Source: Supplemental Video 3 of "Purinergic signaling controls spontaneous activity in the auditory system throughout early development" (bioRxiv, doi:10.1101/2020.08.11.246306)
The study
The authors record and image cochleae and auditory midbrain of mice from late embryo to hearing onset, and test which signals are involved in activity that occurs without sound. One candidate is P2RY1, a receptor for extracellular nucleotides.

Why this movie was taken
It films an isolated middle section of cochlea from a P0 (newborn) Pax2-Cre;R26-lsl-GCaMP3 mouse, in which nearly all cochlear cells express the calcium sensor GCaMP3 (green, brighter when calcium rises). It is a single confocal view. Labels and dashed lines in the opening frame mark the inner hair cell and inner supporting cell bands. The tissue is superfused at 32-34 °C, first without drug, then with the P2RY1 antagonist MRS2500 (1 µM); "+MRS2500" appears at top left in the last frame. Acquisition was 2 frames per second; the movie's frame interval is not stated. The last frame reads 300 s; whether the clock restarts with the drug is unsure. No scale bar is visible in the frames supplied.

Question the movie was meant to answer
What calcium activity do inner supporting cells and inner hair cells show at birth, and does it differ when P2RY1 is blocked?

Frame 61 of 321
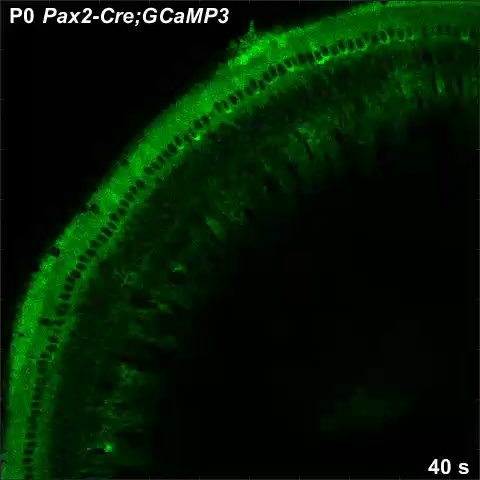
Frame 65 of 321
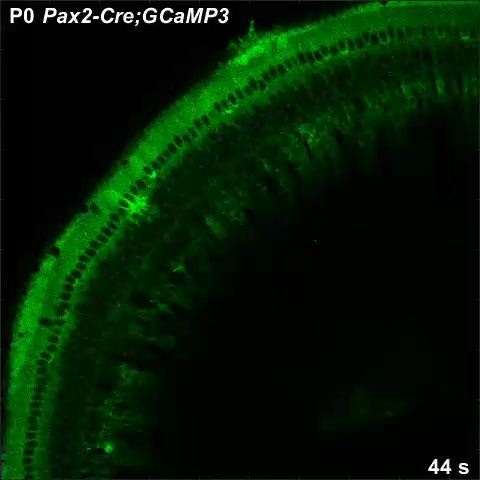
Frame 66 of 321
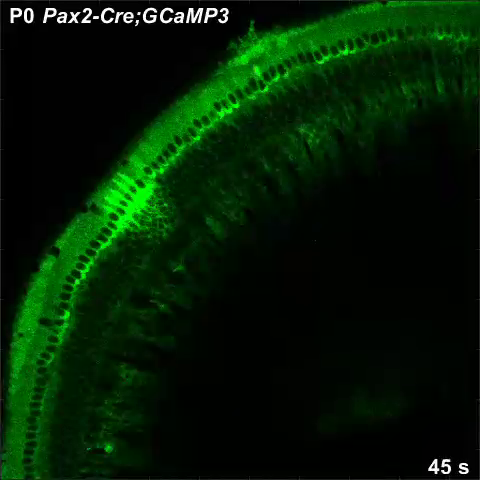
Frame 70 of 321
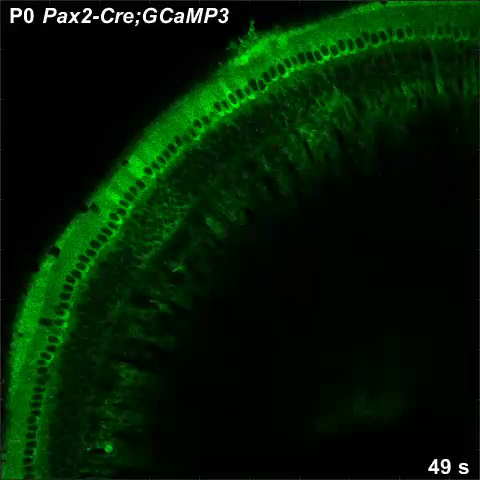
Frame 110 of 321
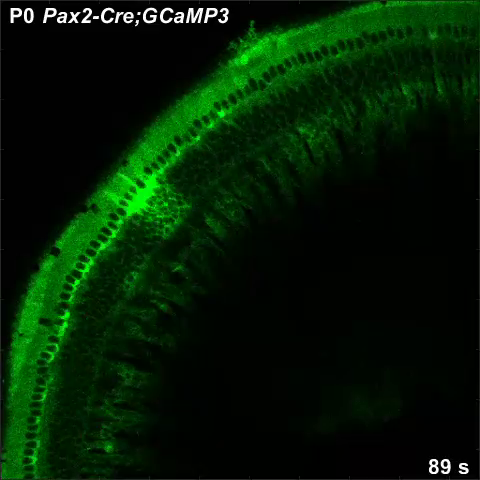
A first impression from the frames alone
The same few inner hair cell positions light up alone, before and during P2RY1 block. Seen: a bright medial cup sits at nearly the same place in the row at about 26 s, with no supporting cell patch beside it, and again at 172, 226, 232, 254 and 281 s in MRS2500. A second position several cells away lights at 40 s, during the 110 s burst decay, and at 232 and 254 s. A third near the row's end keeps its cup at 112 s and lights at 232 and 263 s. Most neighbours stay dark. Established: immature inner hair cells can fire calcium spikes intrinsically [PMC5242392]. Inference: a small subset may be more excitable and act as autonomous or pacemaker-like cells whose firing continues when supporting cell drive is removed, so the drug may unmask these cells rather than create new activity. The notes saw recurrence under the drug but did not link it to pre-drug cells. Matching is by position in sampled frames, so adjacent cells could be confused. Better focus or higher reporter level in those cells is an alternative.

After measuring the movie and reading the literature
Lone hair-cell flashes recur, but no pacemakers shown
In one newborn mouse cochlea some inner hair cells flash repeatedly outside the large bursts, before and after an ATP-receptor blocker, but 43 of 83 cells do so under the drug, only 2 of the 5 main recurring cells also rank high in a separate drug-free stretch, and it remains uncertain whether cells keep a stable level of activity.

Before hearing begins, supporting-cell bursts drive groups of inner hair cells, and hair cells can also fire on their own. The first reader saw a few hair cells flash alone before and during P2RY1 block and suggested pacemakers.

Limits first: one cochlea, no physiological test of cause, and the control for hair-cell specificity went against a stable cell trait.

The flashes are real. Drift is under 1 px against 8.5 px spacing, so 83 cells could be followed. Position 1 is cell 52 in 6 of 6 frames and also lights before drug at frame 97. Position 2 is the cell 65 site in 3 of 4 frames; frame 275 is cell 67. Position 3 is cell 79 in 3 of 3. The 26 s event lies in a badly compressed block.

They are not a small exclusive set: 43 of 83 cells are active in the drug segment, and Fig 5D colours most of the row. Activity is uneven, beyond a smooth Poisson rate (p=0.001), and cells 0-24 are silent under drug.

Video 2 shows the same cochlea without drug. Its registration agrees within 0.5 px and its supporting-cell events do not match Video 3's at any tested lag (maximum correlation 0.19), so it is a separate stretch. Of five recurring cells, 79 and 82 rank high there (10th, 4th); 52, 65 and 67 rank 39th, 46th and 29th. Top-ten overlap is 3, against 1.2 by chance (p=0.10). Control cell 19, the most often active, is silent under drug. Fixed pacemakers unmasked by drug are not supported.

A graded tendency is possible but weak. Isolated signal in Video 2 correlates with drug signal in 58 cells (rho 0.53), at every threshold tried (0.30-0.44 for active time). But sustained events give 0.30, falling to 0.17 after controls (p=0.09); the authors' dots give 0.17 (p=0.10); Video 2's own halves agree at only 0.17 (p=0.08); and a strip beside the cups gives 0.63. Fixed texture, compression or focus may therefore produce much of the correlation. Nor is drug activity simply higher: 2.5% of cell-frames against 2.2% in control, reaching 4.0% only near the end.

The paper already reports uncorrelated hair-cell activity after prolonged block and plots all cells' traces. The same lab described it at later ages and ascribed it to potassium build-up; intrinsic firing is known. Cause was not tested here. Only whether cells keep their rank remains open; the 16-bit stacks from the paper's five cochleae could settle it, using unsaturated bursts and neighbouring strips as controls.

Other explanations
(a) Fixed autonomous pacemakers: about 5%. For: cell 52 recurs before and during drug; uneven drug counts. Against: in control Video 2, by mean isolated amplitude, cells 52, 65 and 67 rank 39th, 46th and 29th of 83, only 79 (10th) and 82 (4th) rank high; top-10 overlap is 3 of 10, chance 1.2, p=0.10; the most often active control cell, 19, is silent under drug. Whether any cell drives others was not tested. (b) A graded, stable cell-to-cell tendency (compatible with the best explanation): about 20%. For, in cells 25-82 (58 cells): control vs drug mean isolated signal rho 0.53, stable when any one cell is left out (0.50-0.57); time above threshold rho 0.30-0.44 across thresholds; partial 0.48 after brightness, noise, burst response and trend. Against: sustained events rho 0.30 (CI 0.05-0.56), partial 0.17, p=0.09; authors' dots rho 0.17, p=0.10 in 58 cells and -0.01 in all 83; halves of Video 2 agree at only 0.17, p=0.08; a strip just medial to the cups gives rho 0.63 and an outer strip 0.25, p=0.035, so the measure is not hair-cell specific; cells 0-24 give 0.00. (c) Fixed texture, compression, focus or reporter difference behind that correlation: about 40%. For: those strips, 8-bit video, burst saturation in 40 cells. Against: baseline brightness does not predict drug activity (rho -0.26), and the supporting cell strip gives 0.06. (d) Chance recurrence: could explain the cell 65/67 mix-up, not the over-dispersion. (e) Regional difference (cells 0-24 silent under drug): seen; cause untested. (f) Unseen or out-of-plane supporting cell events before drug: cannot be excluded. Probabilities for (b), (c) concern the correlation only and do not sum with (a).

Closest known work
Nearest: PMC7015667 (Babola 2020; passages opened): same lab, sensor line and drug, later postnatal age; gradual rise of uncoordinated IHC transients in MRS2500, also raised in P2ry1 knockout. Same phenomenon; what is left is only whether individual cells keep their rank from baseline to drug, not found in passages read. PMC5242392 (Johnson 2017; passages opened): IHCs spike without supporting cell calcium signals; single-cell recordings, no map of which cells. PMC6262317 (passages opened): IHC transients with silent periods and partly synchronised neighbours; no stable subset in passages read. PMC9929643 (passages opened): intrinsic vs wave-driven spiking; no pacemaker subset in passages read. PMC13237392 (2026 review; passages opened) and PMC10298803 (passages opened): no pacemaker IHCs in passages read. PMC7316811 (abstract only): 30% of IHCs coupled in mini-syncytia on maturation; different question.

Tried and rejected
Frames 21-60 as control (compression). Frames 21-45 vs drug: rho 0.19, p=0.09. Frames 72-108 vs drug mean: rho 0.39, p=0.001, but vs drug event count 0.23, p=0.04, and local 0.18, p=0.07, with few events. Authors' dots vs drug: -0.01 in 83 cells, 0.17 in 58; partial 0.30, p=0.009. Sustained events partial 0.17, p=0.09. Distant-burst control was weak: 42 of 83 cells lacked data and were filled with the median. Video 2 split half 0.17, p=0.08; non-hair-cell strips 0.63, 0.25 and 0.06. The first script for the Video 2 comparison failed on syntax and was rerun as a check.

